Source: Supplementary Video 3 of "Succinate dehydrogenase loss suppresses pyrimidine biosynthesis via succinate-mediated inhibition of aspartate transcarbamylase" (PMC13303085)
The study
The authors use a genetically encoded aspartate sensor and live-cell imaging to follow relative aspartate level and cell proliferation together in human cancer cells, under several treatments that interfere with aspartate supply.

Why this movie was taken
It shows one such treatment. Clonal 143B osteosarcoma cells in DMEM without pyruvate were given 50 nM rotenone, an inhibitor of respiratory chain complex I. Green is jAspSnFR3, a cytosolic sensor whose GFP fluorescence is brighter when it binds aspartate. Red is nuclear-localised mRuby2 (NucRFP), used to count nuclei and to normalise the green signal. Single merged panel from an Incucyte imager, one scan about every 3 h; the printed clock runs from 0d 0h 0m to 3d 1h 50m. Whether the zero frame is the scan just before drug addition or the first one after it is not stated. Field 0.88 x 0.65 mm; scale bar 200 µm.

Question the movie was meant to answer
What happens, if anything, to the sensor signal and to the number of cells over about three days with rotenone, and when?

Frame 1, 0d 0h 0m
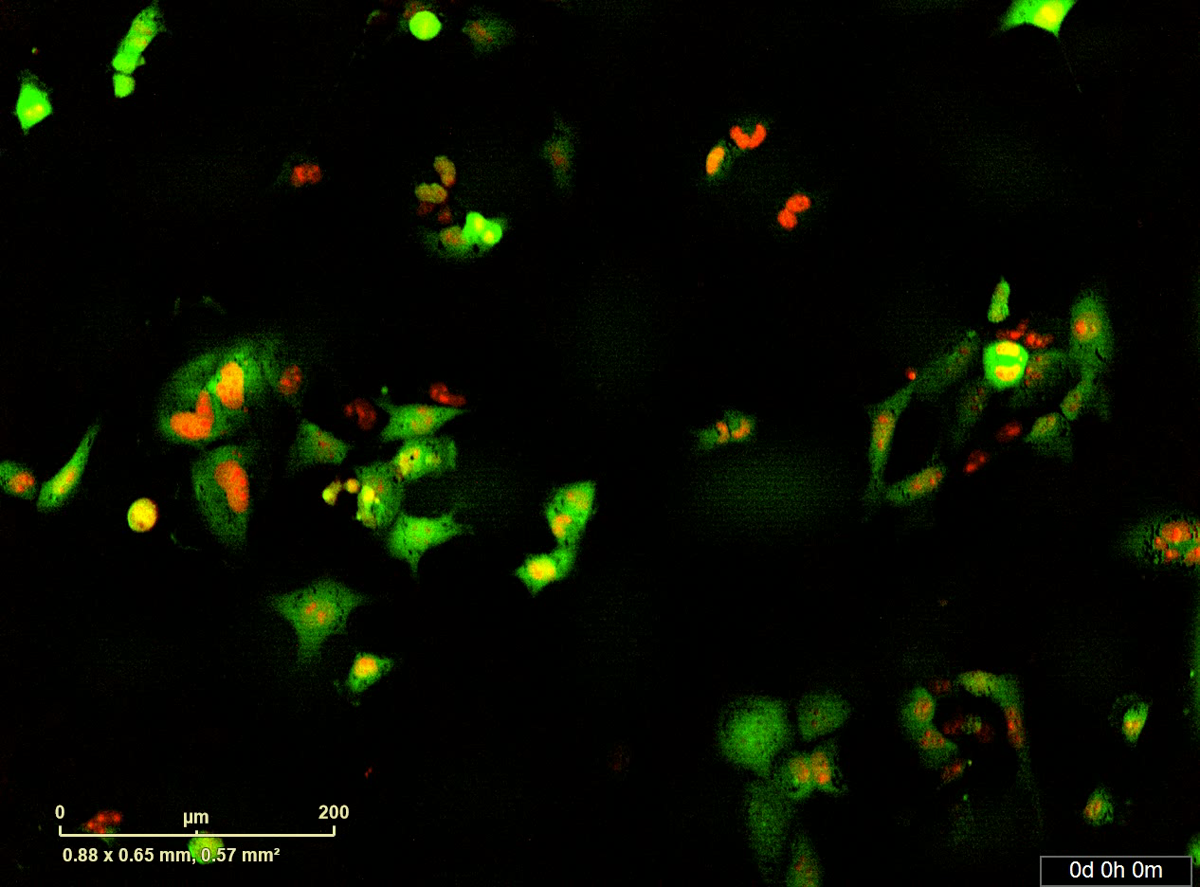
These 143B osteosarcoma cells are attached, spread and probably still dividing, with sensor signal showing in most of them. Left of the large-nucleated cells, one small sphere carries mRuby2 throughout, as expected once the nuclear envelope breaks down in mitosis. In the right cluster, a larger rounded cell about 30 µm across holds two parallel, sharply bounded bars of mRuby2. A nuclear-localised marker should disperse in mitosis, so the bars, which seem joined at one end, fit a horseshoe-shaped or lobed nucleus better than anaphase. Late telophase cannot be excluded from one frame.

Growing cells use aspartate for protein and for both purine and pyrimidine synthesis. They make most of it by transaminating oxaloacetate, whose production needs NAD+. Complex I regenerates that NAD+ by passing NADH's electrons down the respiratory chain. Rotenone blocks this step, and without pyruvate in the medium, cells lack an external electron acceptor for lactate dehydrogenase to use in restoring NAD+. The movie asks whether aspartate, and then proliferation, falls, and whether either recovers.

The baseline is uneven: some cells are bright, some broad flat ones dim, and several nuclei have little visible jAspSnFR3 around them. In a clonal line this probably reflects differing sensor expression and cell thickness as much as aspartate, and rounded cells look bright partly because they are thick. Each cell's change over time is therefore more telling than its starting brightness. Several cells have large, lobed or multiple nuclei, probably from earlier faulty divisions. The sparse layer leaves ample room to proliferate, so crowding should not limit growth early on. Rotenone may or may not already be present.

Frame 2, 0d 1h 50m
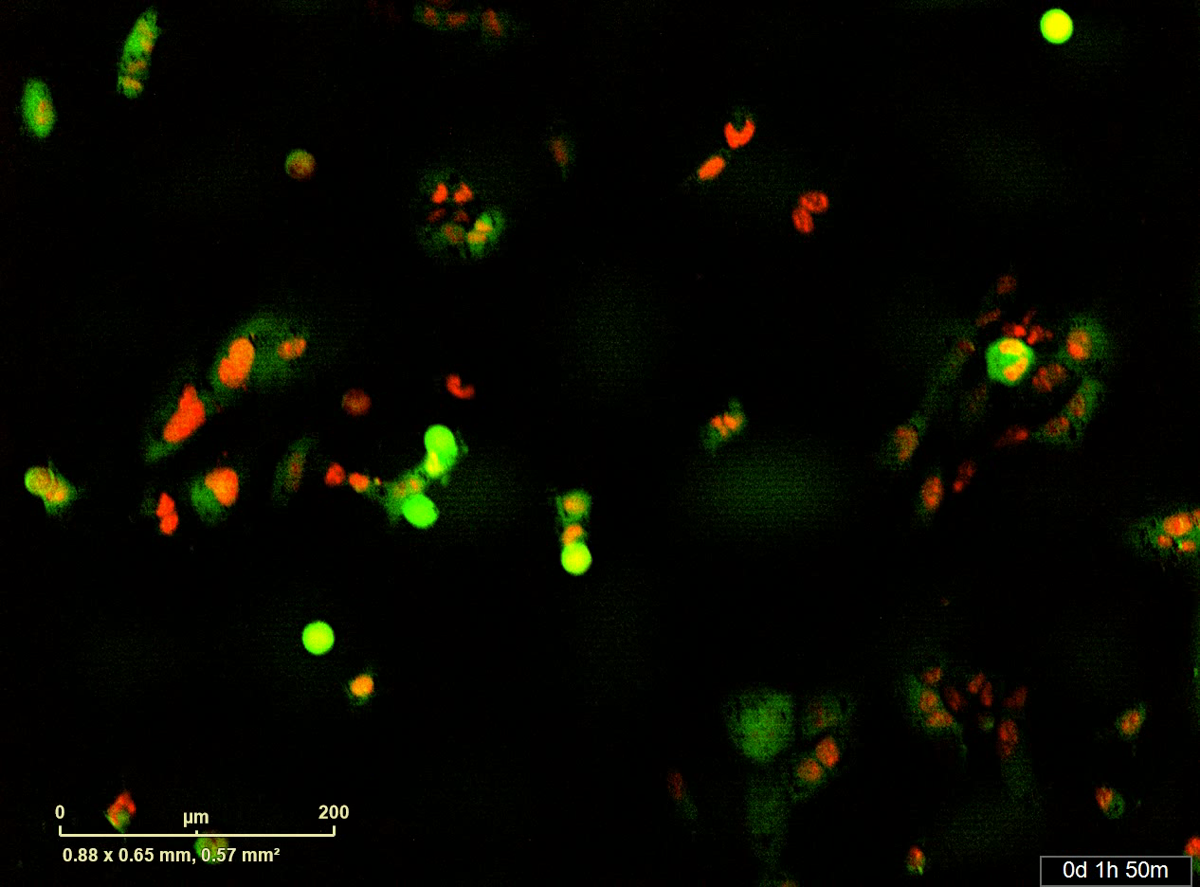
Cytosolic aspartate is probably already falling: the jAspSnFR3 signal around nuclei has dropped to under half, including in the large flat cells on the left, while nuclear mRuby2 and the diffuse background glow have held. This makes a general focus or exposure loss unlikely. A fall within two hours suits a sensor that releases aspartate reversibly, and suggests use is outpacing supply once complex I is blocked. Cytosolic pH could contribute, though the sensor's aspartate response far exceeds its expected response to physiological pH shifts (PMC10942590).

The cells have not stopped cycling. The rounded cell left of the large-nucleated cells, with mRuby2 spread throughout, has given way to two adjacent compact nuclei, probably daughters that have re-imported the marker. Several previously spread cells have rounded, some with diffuse mRuby2, suggesting mitotic entry with nuclear envelope breakdown; stress rounding is possible for others. Their brightness partly reflects thickness, so it is weak evidence for high aspartate.

The rounded cell with two mRuby2 bars in the right cluster is still single, and the bars now form one continuous C. Its marker has stayed inside a nucleus, which favours one curved or lobed nucleus over separating chromosomes.

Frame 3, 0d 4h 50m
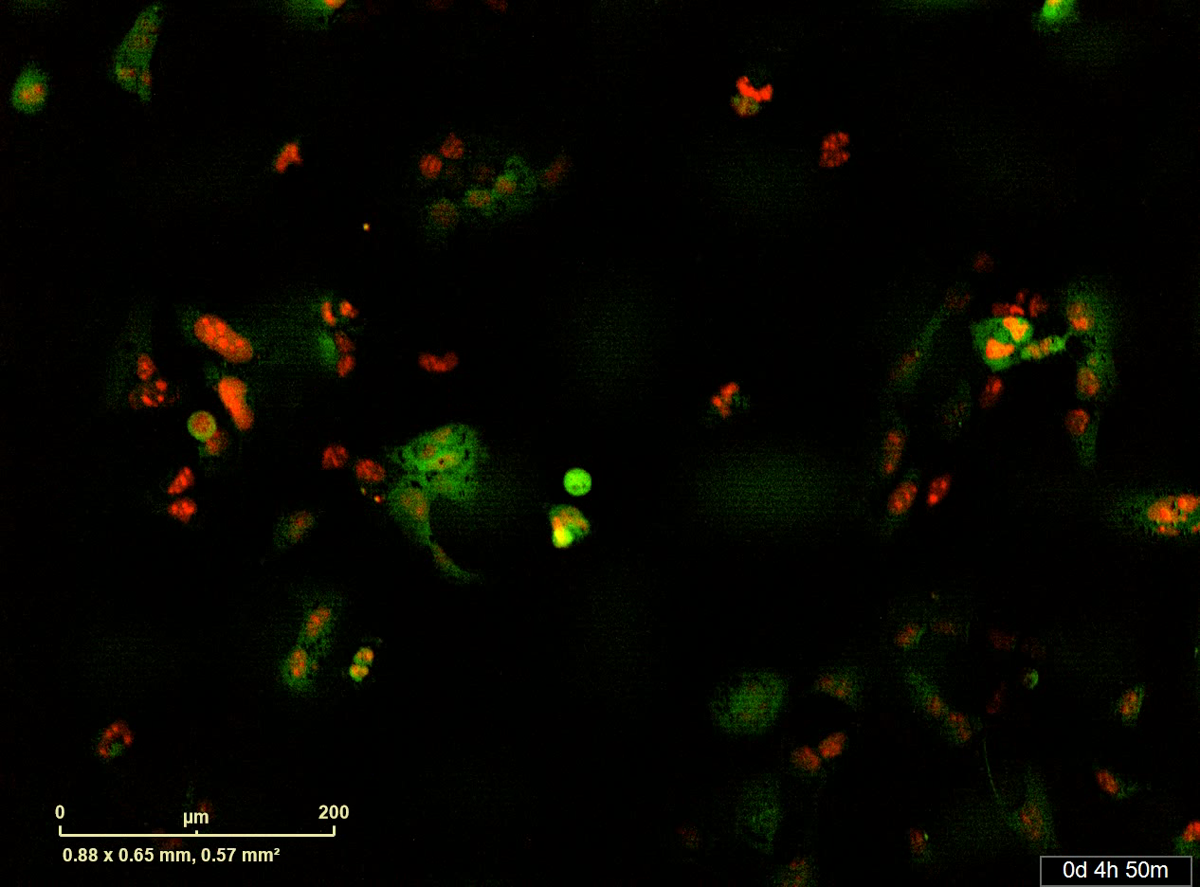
The cells are still completing divisions that probably began before or soon after complex I was blocked, while cytosolic aspartate keeps falling. The isolated bright round cell at lower left has been replaced by two adjacent spread cells, each with its own nucleus, most likely its daughters. The bright rounded cells in the central cluster have given way to a flat, multinuclear patch, a spread group whose cell borders can't be resolved. This supports mitotic rounding, rather than lethal stress, for most of them.

jAspSnFR3 looks much dimmer in these respread cells, but flattening alone would do that. The better evidence is cells that stayed flat: around the large-nucleated cells at left the cytosolic sensor signal has roughly halved again, more than nuclear mRuby2 has dimmed, and the broad flat cell at lower right has also lost close to half.

The rounded cell in the right cluster has flattened and its sensor has dimmed. Its mRuby2 now shows as two lobes within one cytoplasm, so a large lobed or binucleate cell that had been contracted at the start is likelier than a completed division. A newly rounded cell beside the large-nucleated cells, and another in the central column, hint that mitotic entry continues.

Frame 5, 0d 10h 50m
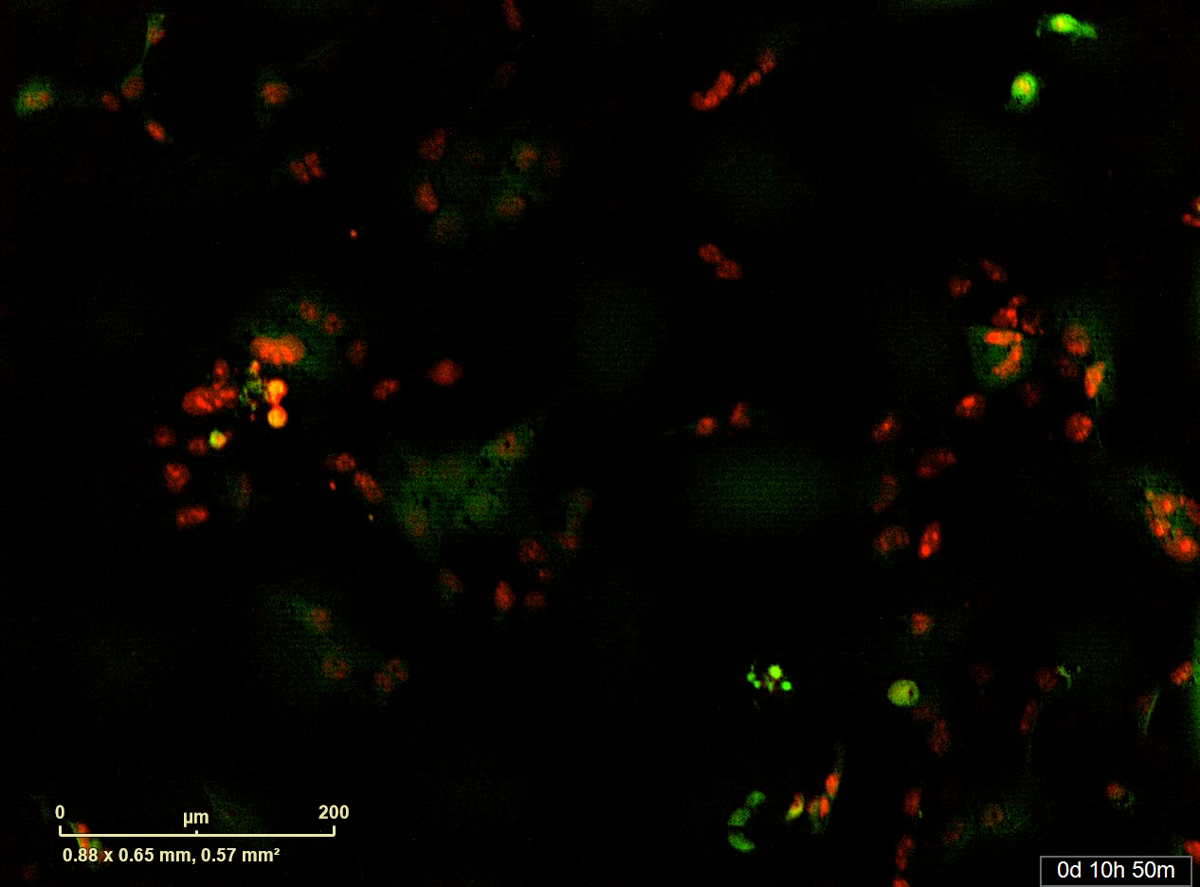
Cytosolic aspartate keeps falling, yet the cells still divide. Perinuclear jAspSnFR3 is now typically below a fifth of its starting level, and it is fainter in cells that were already flat, such as the upper-central group and the multinuclear patch. mRuby2 remains readable and the stationary background haze is unchanged, arguing against weaker illumination. Aspartate already present and residual synthesis probably still support some cell cycles: two neighbours toward the lower right rounded together, then gave way to a tight group of small nuclei, most likely their progeny. Nuclei number roughly a fifth more than at the start, though migration contributes.

Some cells are dying. Bright fragments beside the large-nucleated cells and in the lower centre look like apoptotic bodies; their brightness reflects compaction, not reliably aspartate. The rounded cell I read as possible mitotic entry beside the large nuclei stayed round, then shrank, so it was probably dying instead. In the right cluster, the formerly round cell is spread around one long, curved nucleus, as expected of a large lobed interphase cell with low sensor signal.

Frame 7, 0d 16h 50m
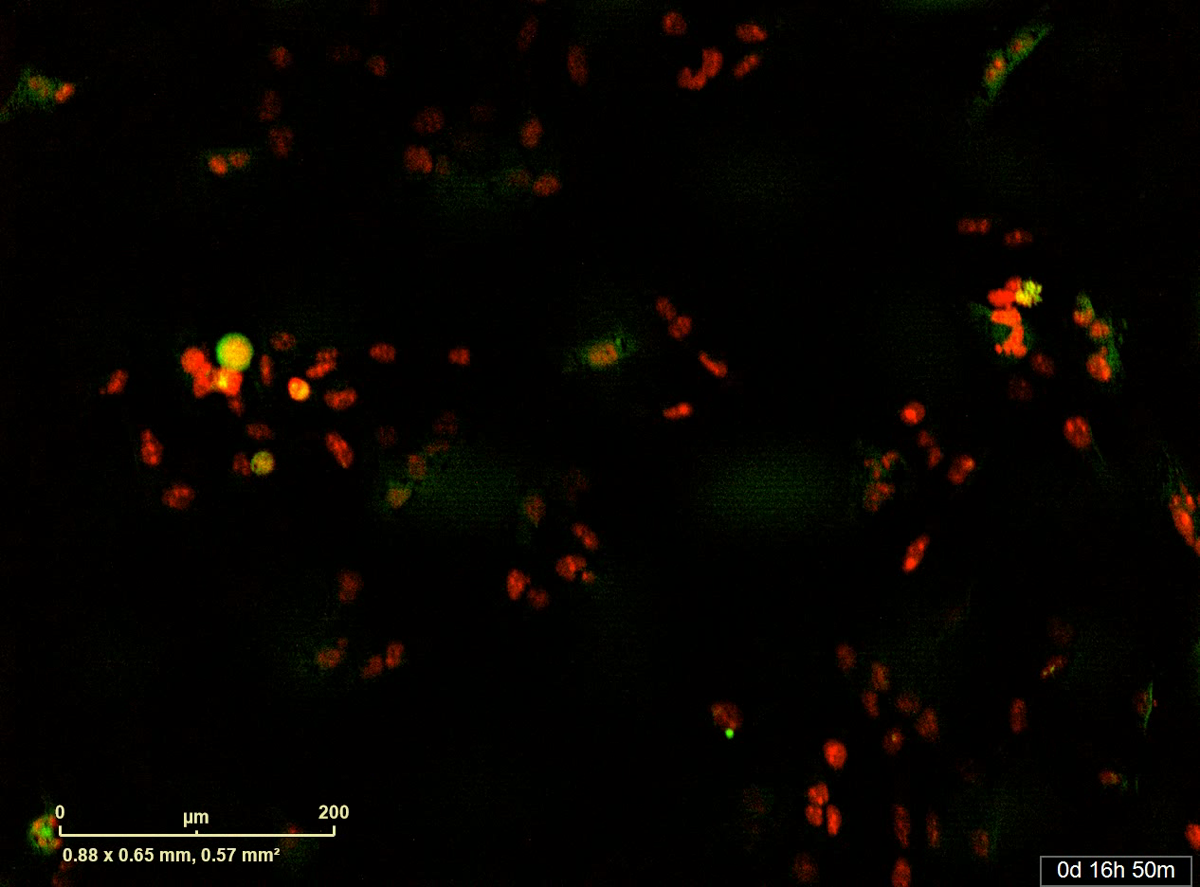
Most cells now hold low cytosolic aspartate, yet some still divide, so the metabolic drop has not yet become a clean cell-cycle arrest. Little jAspSnFR3 surrounds most spread nuclei, while their mRuby2 remains clear, so the sensor is near its lowest level. It stays visible in a few spread cells, including one that probably crawled out of the multinuclear patch, so cells differ in aspartate, sensor expression or thickness. The patch itself has faded to the diffuse glow that was already there before it formed, which supports a real fall in those cells.

The rounded cell at lower right flattened into a two-nucleus pair, and a cell that rounded at the patch's edge was replaced by two adjacent nuclei, most likely two divisions. One of the large-nucleated cells seems to have become a big sphere with mRuby2 throughout, suggesting mitotic entry, though stress rounding remains possible.

Nuclei have not become clearly more numerous since 10h 50m, and a new clump of fragments in the right cluster suggests another death.

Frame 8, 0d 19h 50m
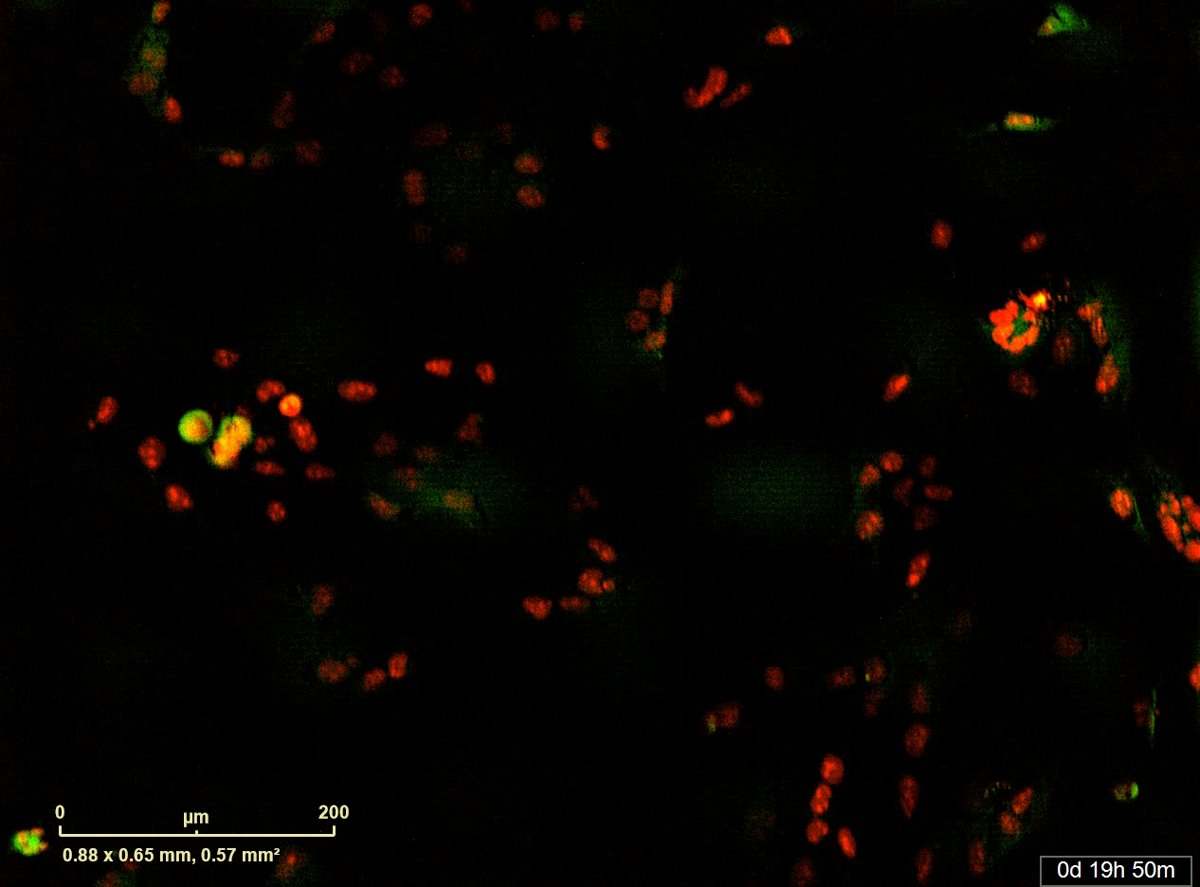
The low-aspartate state persists without recovery: most spread cells still have little jAspSnFR3 around clearly labelled nuclei. Cell number changes little, with possible divisions roughly offset by losses. Nuclei are about 1.3-1.4 times their starting number, where cells doubling daily would have reached about 1.8 times, so proliferation is probably slowing, and after the sensor had already fallen. The bright spread cell in the centre is gone as such, with a four-nucleus group now next to its old position. It may have moved there and dimmed, or divided. At the upper right, a signal-bearing pair has probably separated into two cells that retain sensor signal, so differences between cells persist.

Among the large-nucleated cells, a sphere remains undivided after three hours and its neighbour has also rounded, with mRuby2 overlapping the cytosolic signal. This weakens my mitotic reading of the sphere: delayed mitosis or stress rounding is likelier than a normal division. The lobed cell in the right cluster now shows a ring of nuclear lobes, consistent with a multinucleate or highly lobed cell. The vesiculated cell at lower left has shrunk and brightened, probably dying, so its brightness does not mean aspartate recovered.

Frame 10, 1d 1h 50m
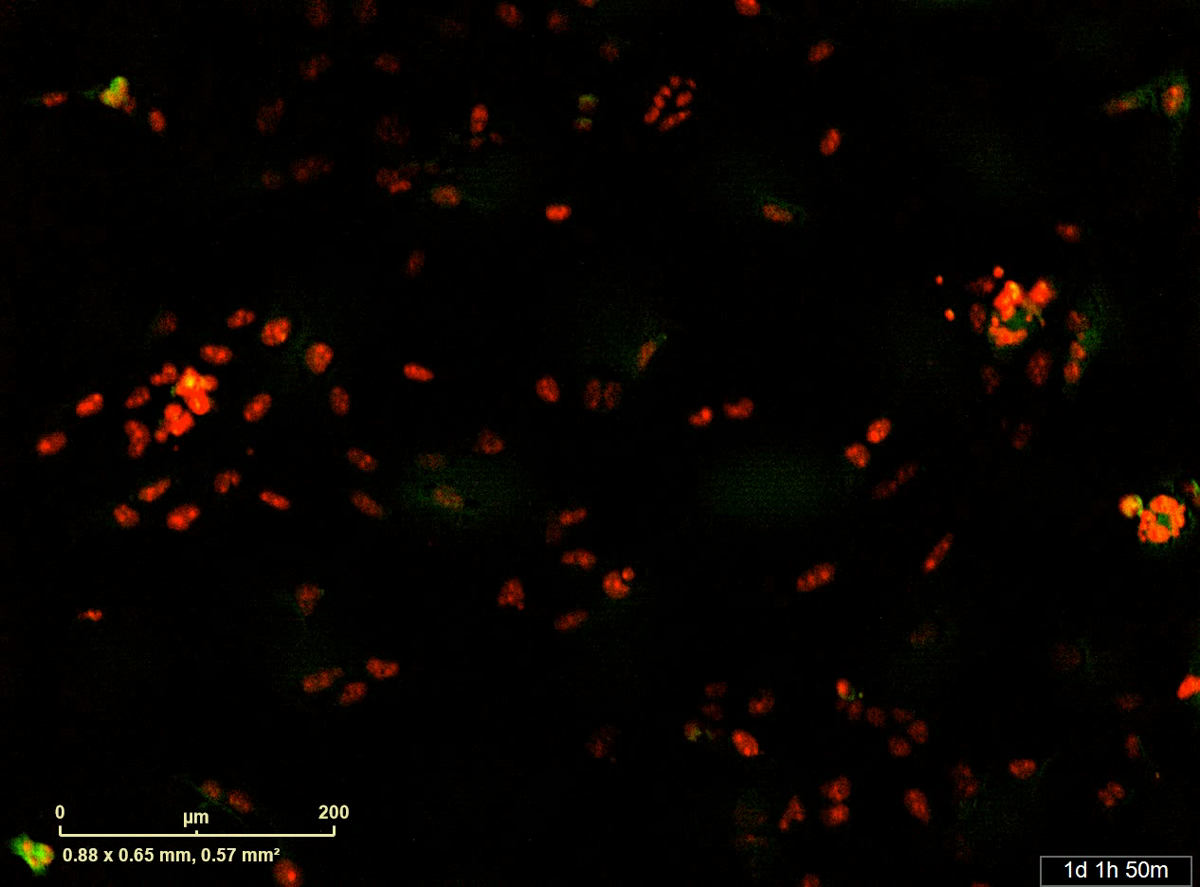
The low-aspartate state persists past a day without general recovery: spread cells still show little jAspSnFR3 around clear nuclei. The cells are cycling slowly rather than arrested: nuclei rose over these six hours to about 1.5-1.6 times the starting number, still short of the roughly twofold expected of daily doubling. The flattened cell or group beside the right multinucleate cell contracted into bright, ragged bodies, then spread again with weaker sensor signal. It shows about three nuclei both before and after, so contraction and respreading explain this better than division, and its brief brightening probably reflects thickness, not renewed aspartate supply.

At left, the large spheres are gone; compact clumps of bright, lobed nuclear mRuby2 now occupy their place. The marker's return to nuclei favours delayed mitosis with abnormal exit over simple stress rounding, though dying cells may contribute. High rotenone doses disrupt microtubules in COS-7 cells, but microtubules there were reported intact at 100 nM (PMC5539279), and abnormal nuclei were present at the start. More nuclei surround these clumps, through division, migration or both.

A ring of small nuclear lobes at the top adds another probable multinucleate cell, while new fragments beside the right one suggest further death.

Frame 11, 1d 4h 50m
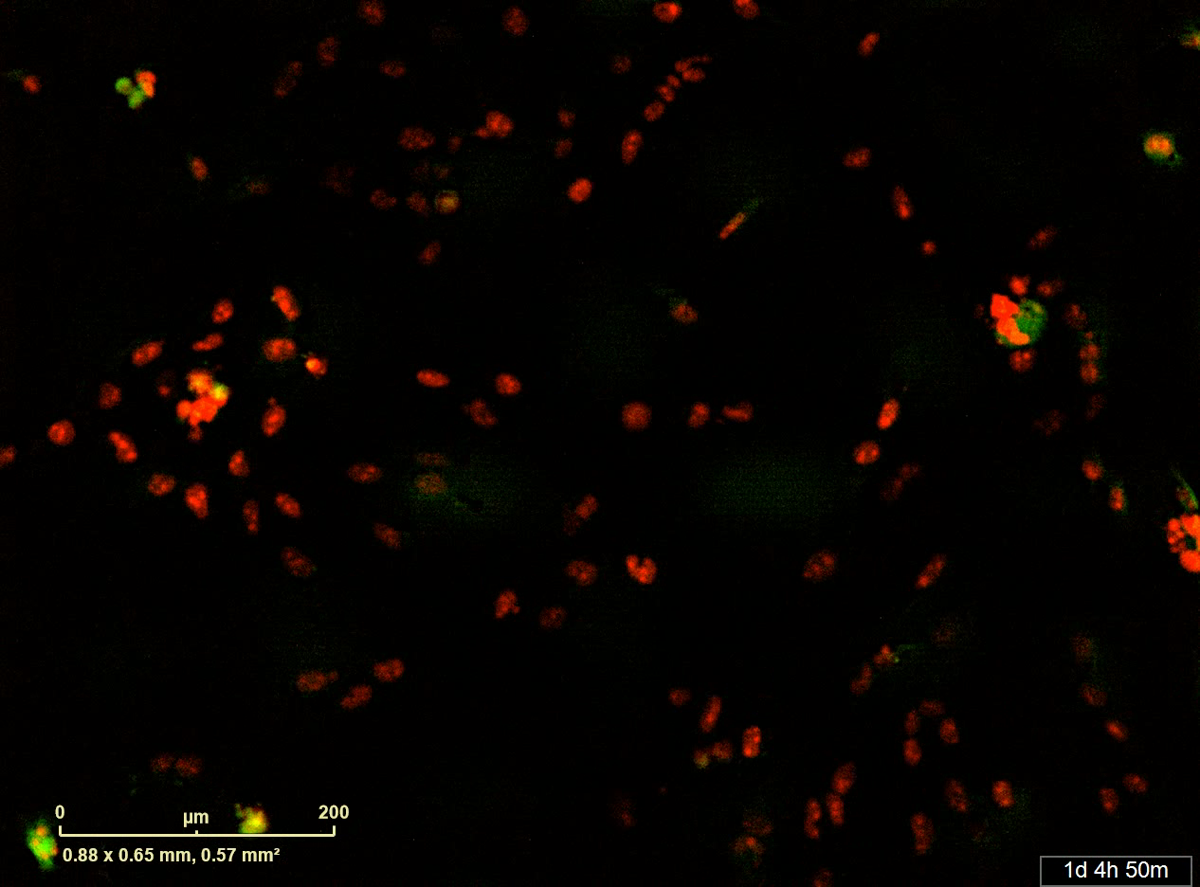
Most cells remain low in cytosolic aspartate, with no general recovery, and proliferation is slow but not arrested. Most spread cells still show little jAspSnFR3 around clear nuclei. The bright round cell beside the far-right multinucleate cell has been replaced by two neighbouring nuclei with fainter sensor signal, most likely its daughters flattening after division. Near the top, a small signal-bearing pair has likewise dimmed while keeping its nuclear mRuby2, which spreading could explain without a new fall in aspartate.

The multinucleate cell in the right cluster has contracted into a sphere, with its nuclear lobes on one side and brighter cytosol on the other. It still contains sensor, but added thickness makes this poor evidence of recovery. The upper-right spread cell has also rounded, through either mitotic entry or stress.

The upper-left bright cell is now several separate lobes, and a compact, irregular bright cell has appeared at lower left; both may be dying. Nuclei around the left clump are more dispersed, so migration explains much of the rearrangement, with little net growth.

